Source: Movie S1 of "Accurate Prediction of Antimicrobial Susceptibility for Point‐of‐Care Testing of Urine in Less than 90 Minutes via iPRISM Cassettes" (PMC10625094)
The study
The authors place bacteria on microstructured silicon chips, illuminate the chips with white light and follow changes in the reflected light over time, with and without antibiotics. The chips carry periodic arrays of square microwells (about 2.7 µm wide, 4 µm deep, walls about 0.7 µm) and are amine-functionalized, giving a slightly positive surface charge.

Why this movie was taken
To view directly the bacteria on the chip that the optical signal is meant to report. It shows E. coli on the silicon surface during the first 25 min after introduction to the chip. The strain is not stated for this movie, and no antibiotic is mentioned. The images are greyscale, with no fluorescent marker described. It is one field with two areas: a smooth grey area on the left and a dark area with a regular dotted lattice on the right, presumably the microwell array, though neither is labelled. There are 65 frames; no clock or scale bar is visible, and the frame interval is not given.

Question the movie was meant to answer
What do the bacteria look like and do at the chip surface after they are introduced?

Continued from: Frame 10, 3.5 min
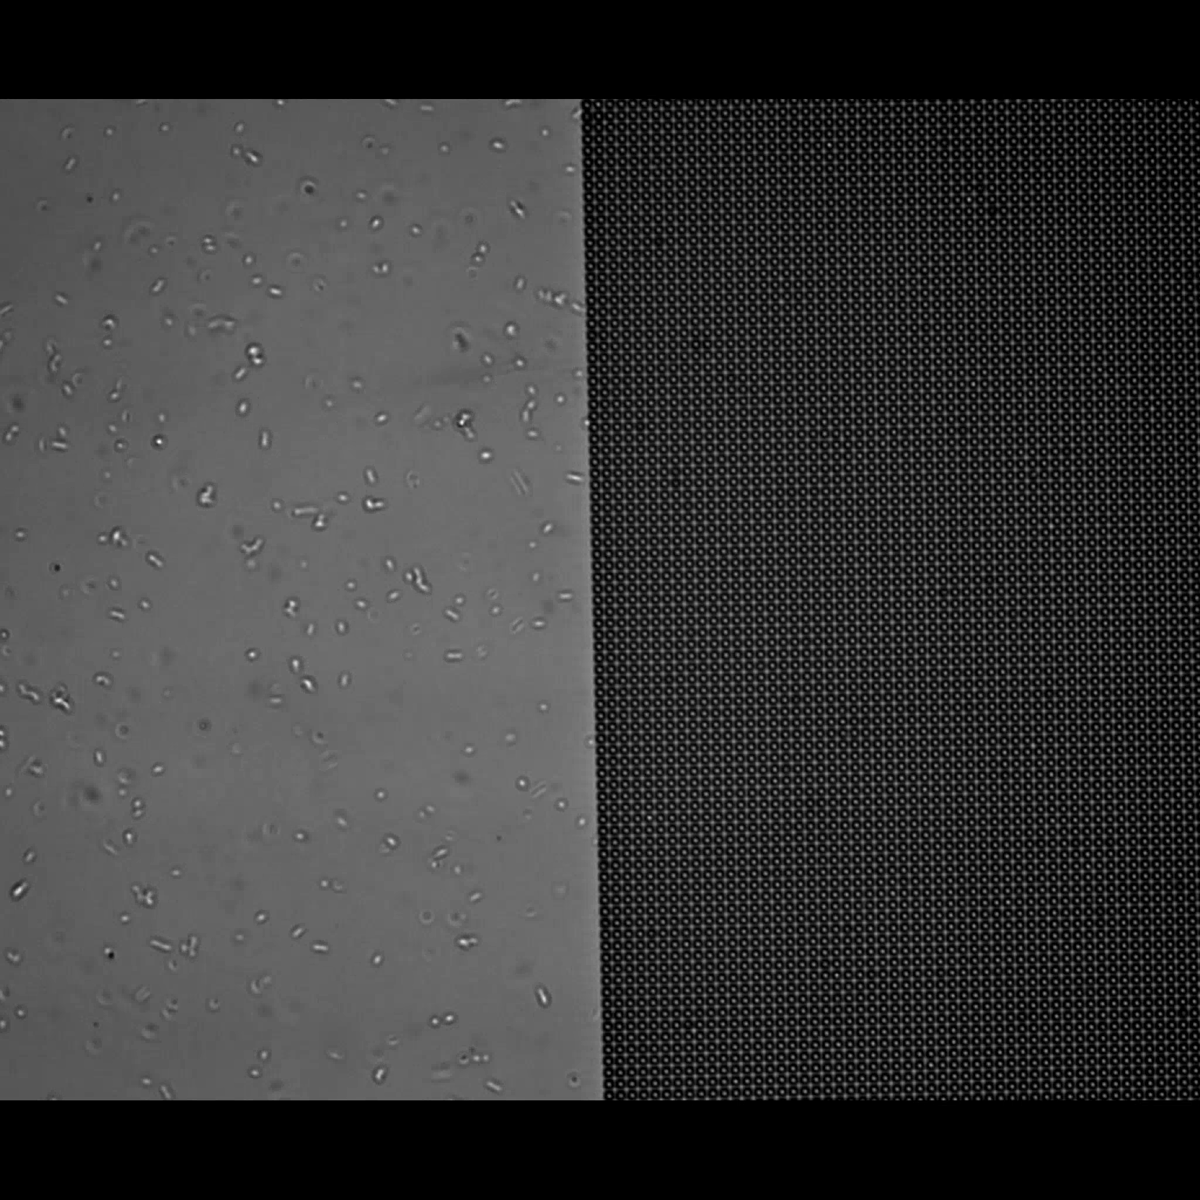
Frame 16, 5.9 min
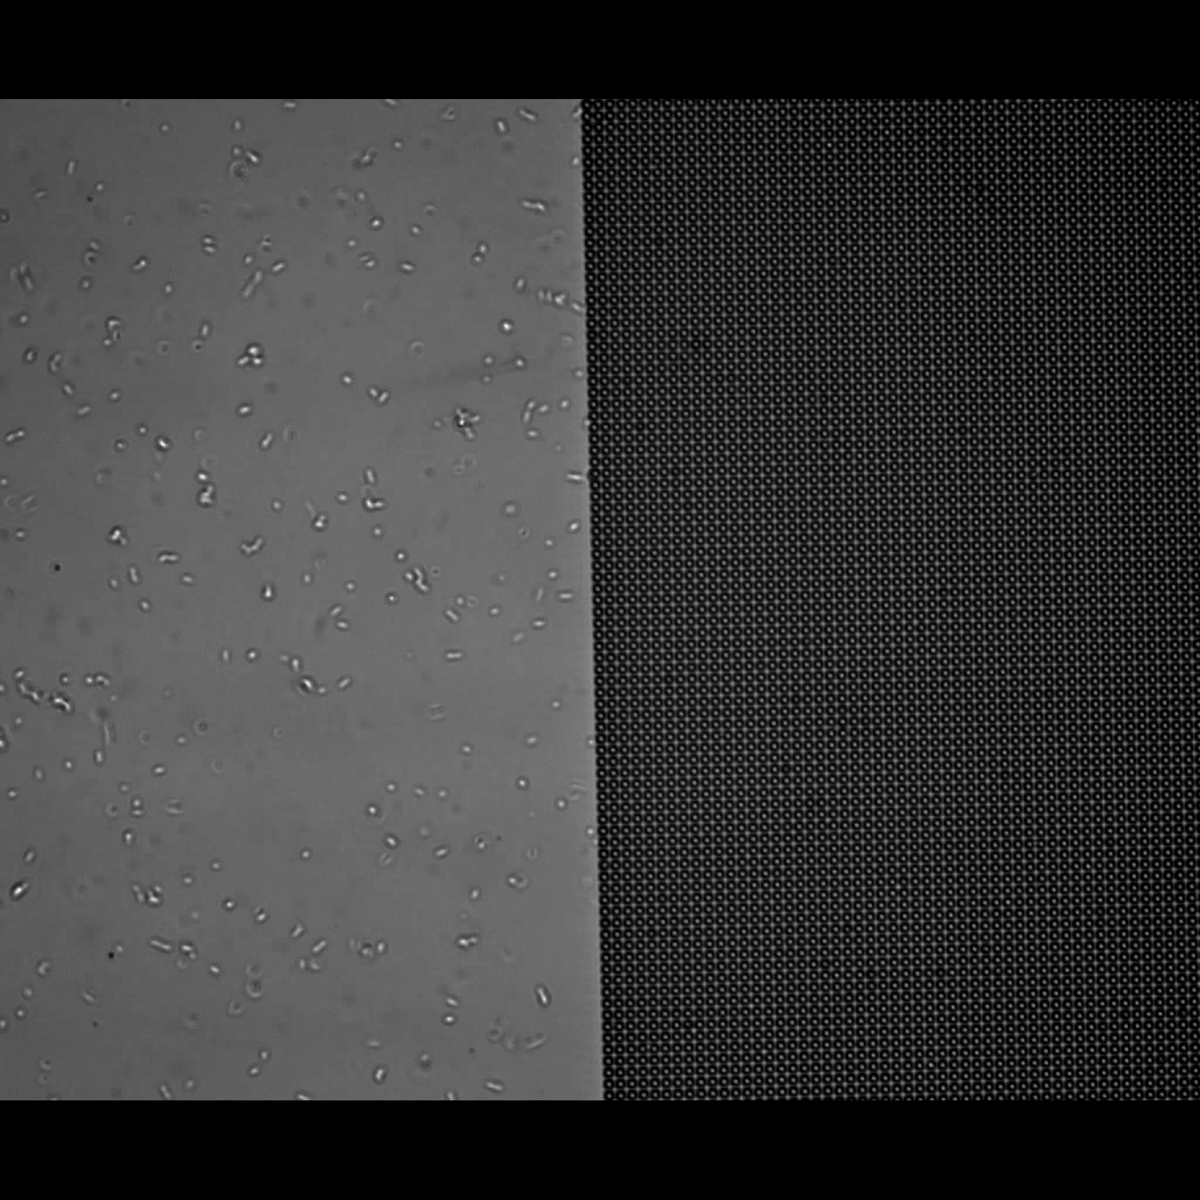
The strongest attachments are lasting for minutes, while encounters between cells form and dissolve within a sample or two. In the lower part of the smooth area, blurred cells gather at 5.1 min and lie as a loose chain at 5.5 min; by 5.9 min they are spaced apart. Neither growth nor strong adhesion fits that speed. Cells probably arrived from the liquid, met by diffusion or in the current, and separated because little bound them together.

Other contacts firm up. The former Y-shaped trio keeps shifting until about 4.3 min, then holds a compact arrangement from 4.7 min beside its unmoving long neighbour, perhaps as its cells gained more contact with the chip; in other bacteria, adhesion strengthens within minutes of first contact (PMC5491521). A rod beside the central stacked pair swings from upright to slanted without leaving, again fitting a polar tether. The group at the left edge keeps its core rods as a few neighbours join. Arrivals and losses nearly cancel in each sample, but slightly more cells now lie on the smooth area than in the first minutes.

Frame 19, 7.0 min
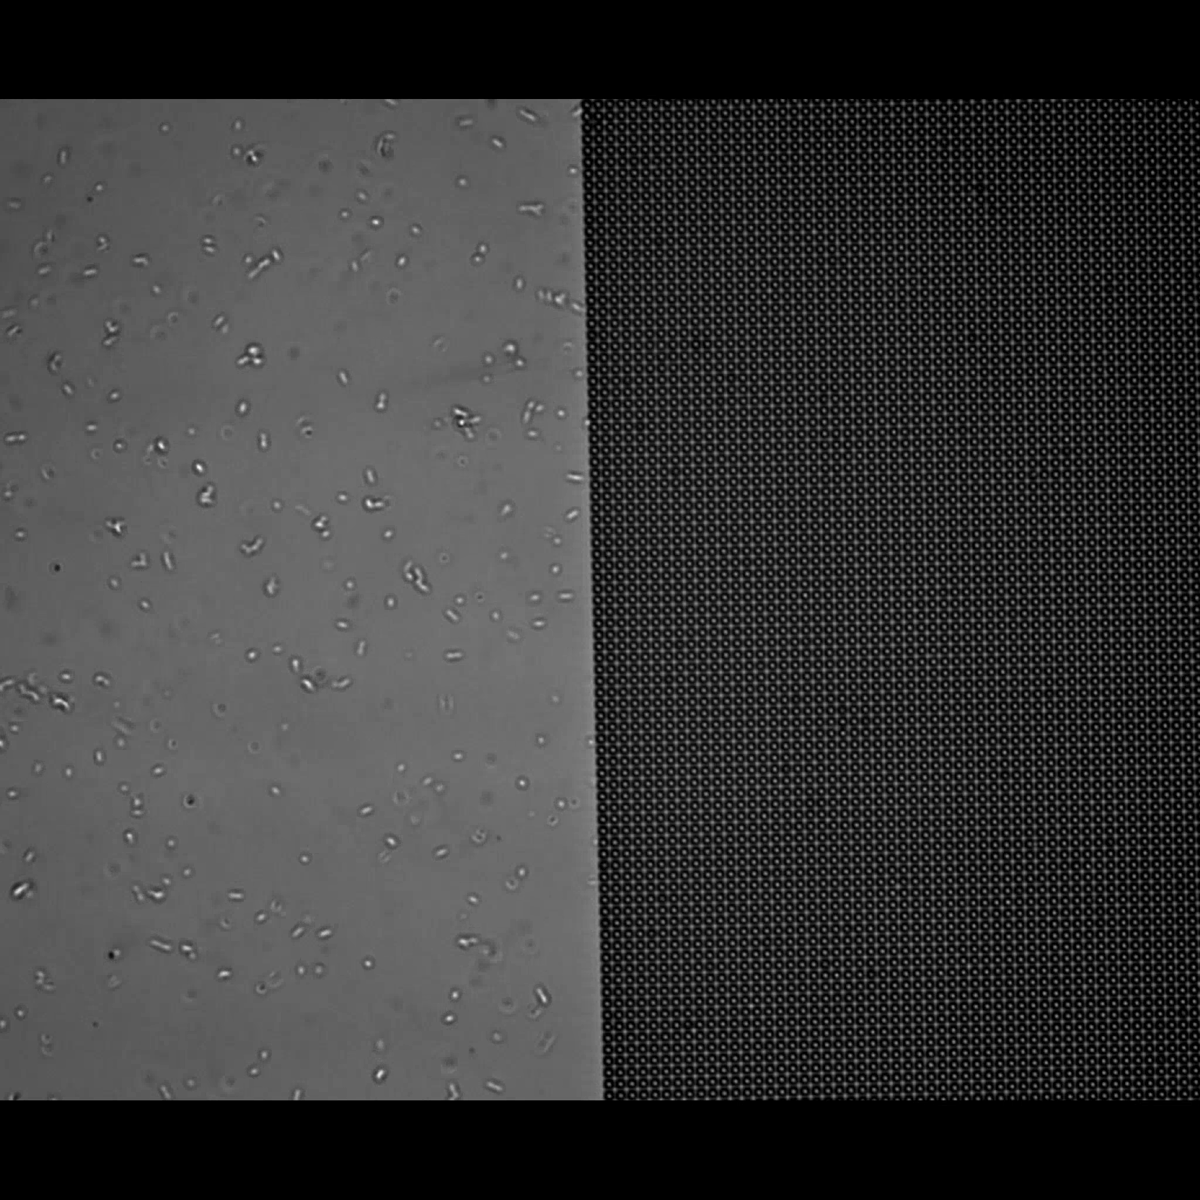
Cells just above the chip now look as if they are jostled by Brownian motion and a weak current rather than swimming. Near the chain-like group at the left edge, a defocused rod turns from upright to slanted to nearly flat between 5.9 and 6.6 min while staying within a few cell lengths. Below it, another defocused cell also reorients near one site and looks like a compact ringed spot by 7.0 min, perhaps tipped on end. If these are the same cells throughout, drag close to the surface or a loose tether would explain the slow wandering. Active swimmers would probably leave, although fast ones could be missed at this sampling.

Capture remains selective: the core of the left-edge group and many single rods hold their positions. In the middle, one of two adjacent rods appears to move to the other side of its neighbour by 6.2 min, then stays nearby but turns, as if weakly held. Lower down, a small blurred group slides toward the array as it disperses. Over several minutes, arrivals are running slightly ahead of losses.

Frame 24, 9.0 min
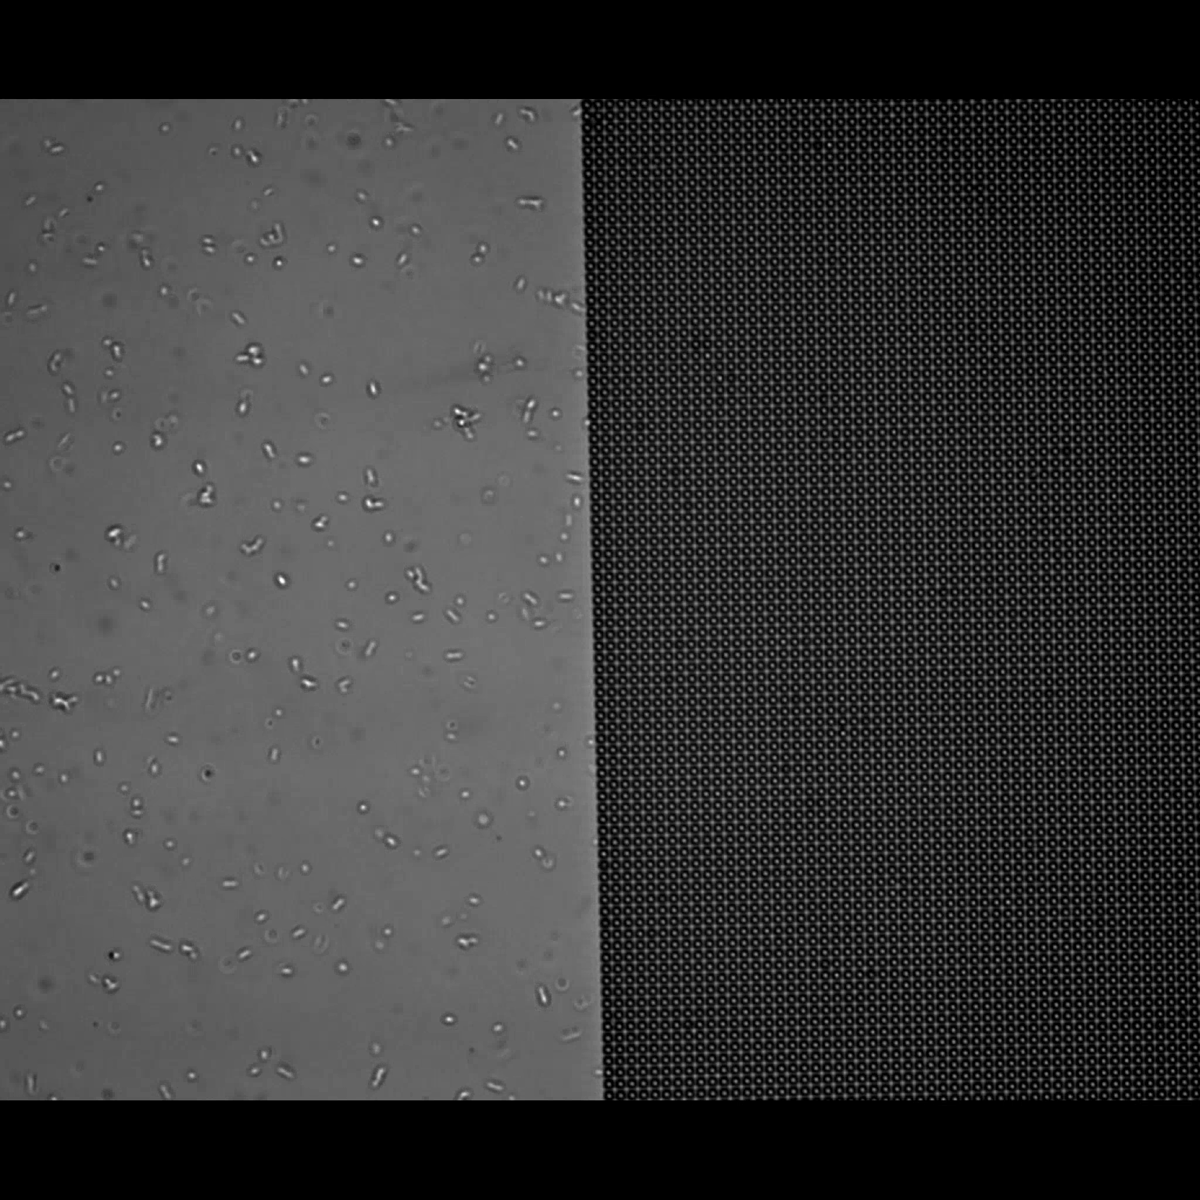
The attached population keeps its long-lived members while weakly held cells go on sampling other positions. Several small clumps near the array, the three-cell group in the upper middle, the core of the left-edge group and the central stacked pair all keep their places, so their capture now spans minutes. In the central smooth area, a rod that shows its full length until about 7.8 min becomes a bright, compact spot close to the same site from 8.2 min. It has probably tipped onto one pole, since shortening or division would not be so quick.

Loose groups form and dissolve within a few samples. A curved group in the lower left comes apart at 8.2 min, while cells a few lengths away draw together and lie as a tight cluster by 9.0 min. The long chain in the upper part is replaced by a U-shaped group a little way off. Several defocused cells linger as a loose cloud, which favours slow diffusion or weak linkage over swimming. The smooth area now holds about one-sixth more in-focus cells than at the start, so landings slightly outpace departures.

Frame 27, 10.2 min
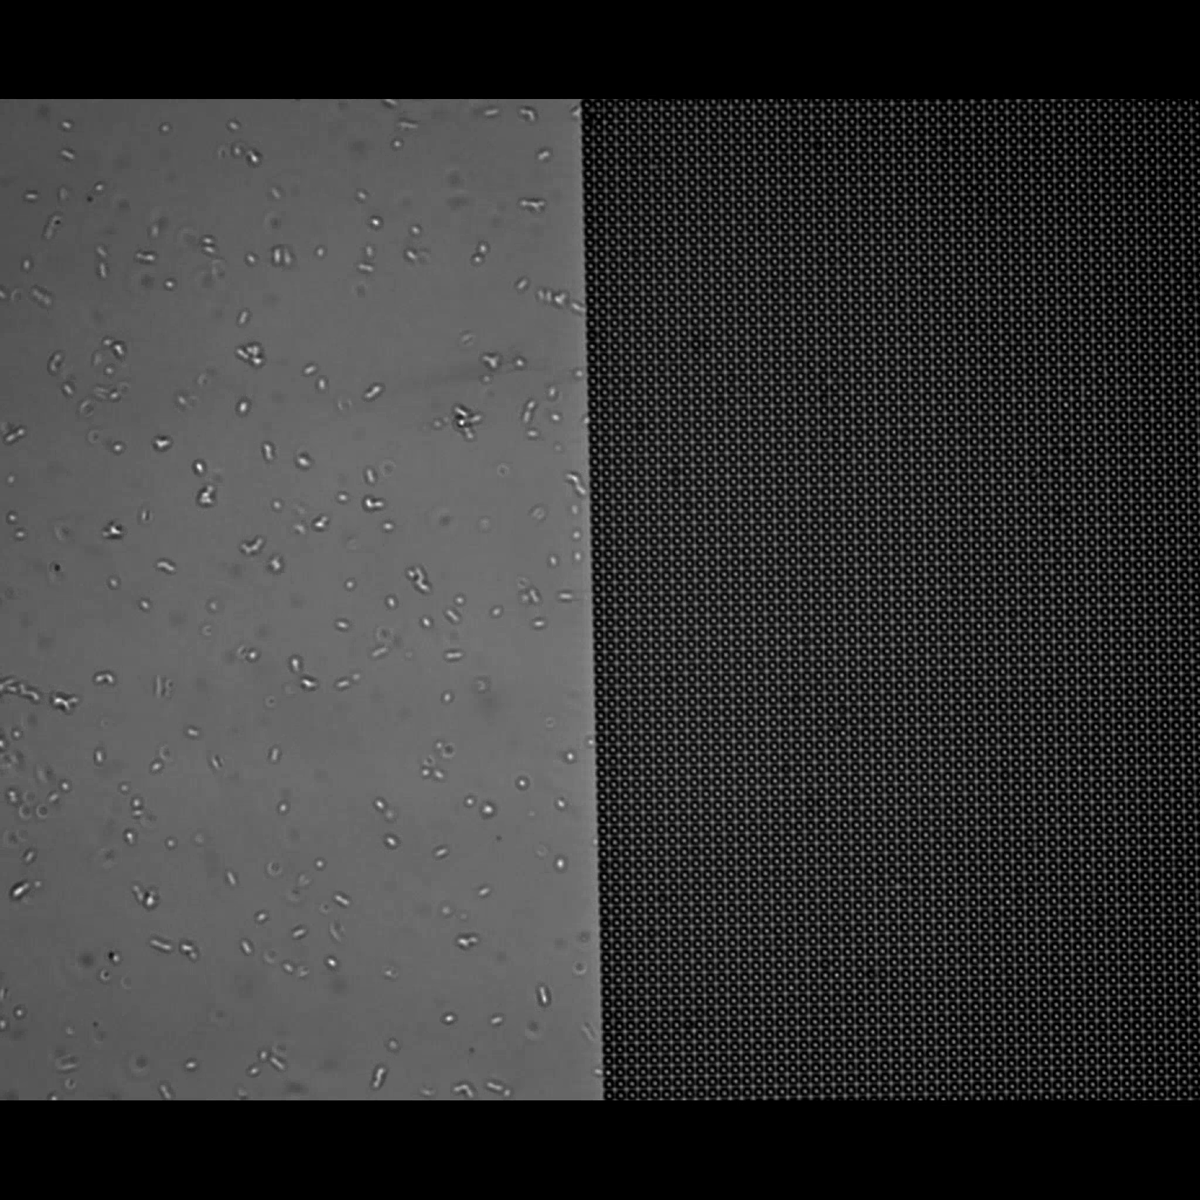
Many cells are held in place without being locked in orientation, which suggests contact too small to stop rotation. In the lower smooth area, one rod goes from flat to slanted to nearly upright, then leans the other way by 10.2 min, and two neighbours also change tilt. Each stays within about a body length. A free rod would probably diffuse a few lengths in that time, so a tether is likely. Brownian torque could turn them, but a flagellar motor cannot be excluded: motor-tethered cells in other assays spin several times per second, too fast to follow here.

Some contacts consolidate: compact cells above the left-edge group form an arch from 9.8 min that persists, and a rod at the array border gains a neighbour. Other groups loosen: the U-shaped group shifts into two parallel rods, and a lower-left cluster breaks up by 9.4 min. The central stacked pair and left-edge chain remain fixed. Net occupancy shows no clear change.

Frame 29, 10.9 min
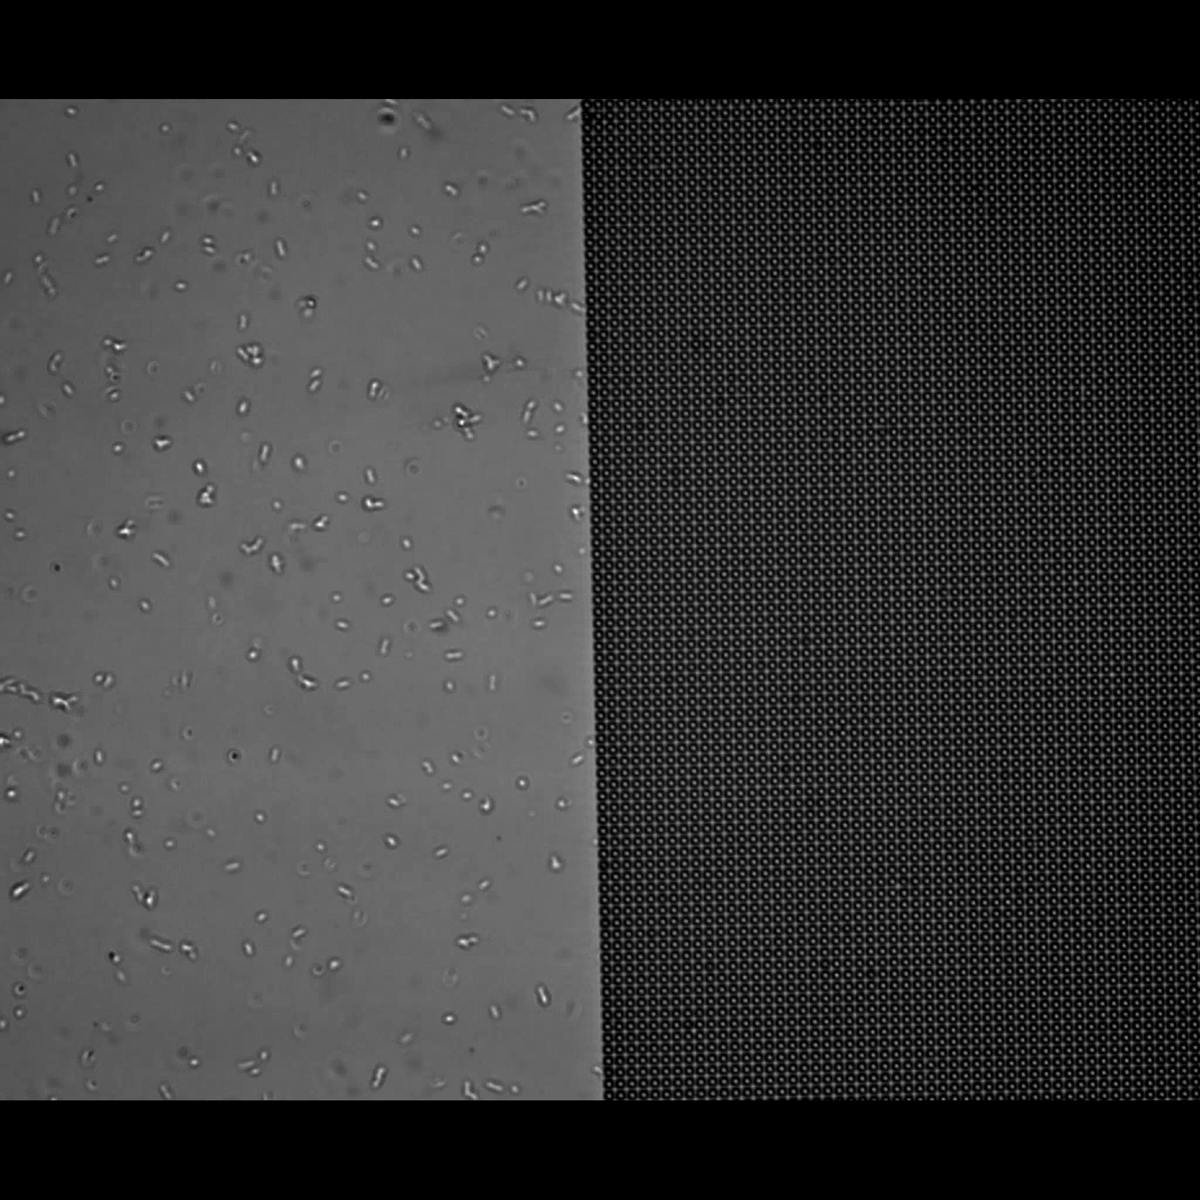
Rotation continues both in tethered cells and in cells hovering just above the chip. One defocused cell in the lower middle of the smooth area lies as a slanted rod at 10.2 min, looks shorter and steeper at 10.5 min, and by 10.9 min is a compact, dark-centred spot about a cell length away. The likeliest reading is a rod turning end-on while it drifts. It is out of focus throughout and shifts between samples, so it was probably hovering or very loosely held rather than an attached cell letting go. Higher up, a slanted rod swings upright without leaving its site, fitting a polar tether.

Loose associations keep dissolving. The small arch, which I took as a consolidating contact, has opened into separate cells, and the cloud of ringed cells below the left-edge chain has thinned. One of two parallel rods near the array now lies almost in line with a neighbouring rod, probably after turning. The left-edge chain, central stacked pair and several lower pairs remain fixed, and no net gain is evident over this interval.

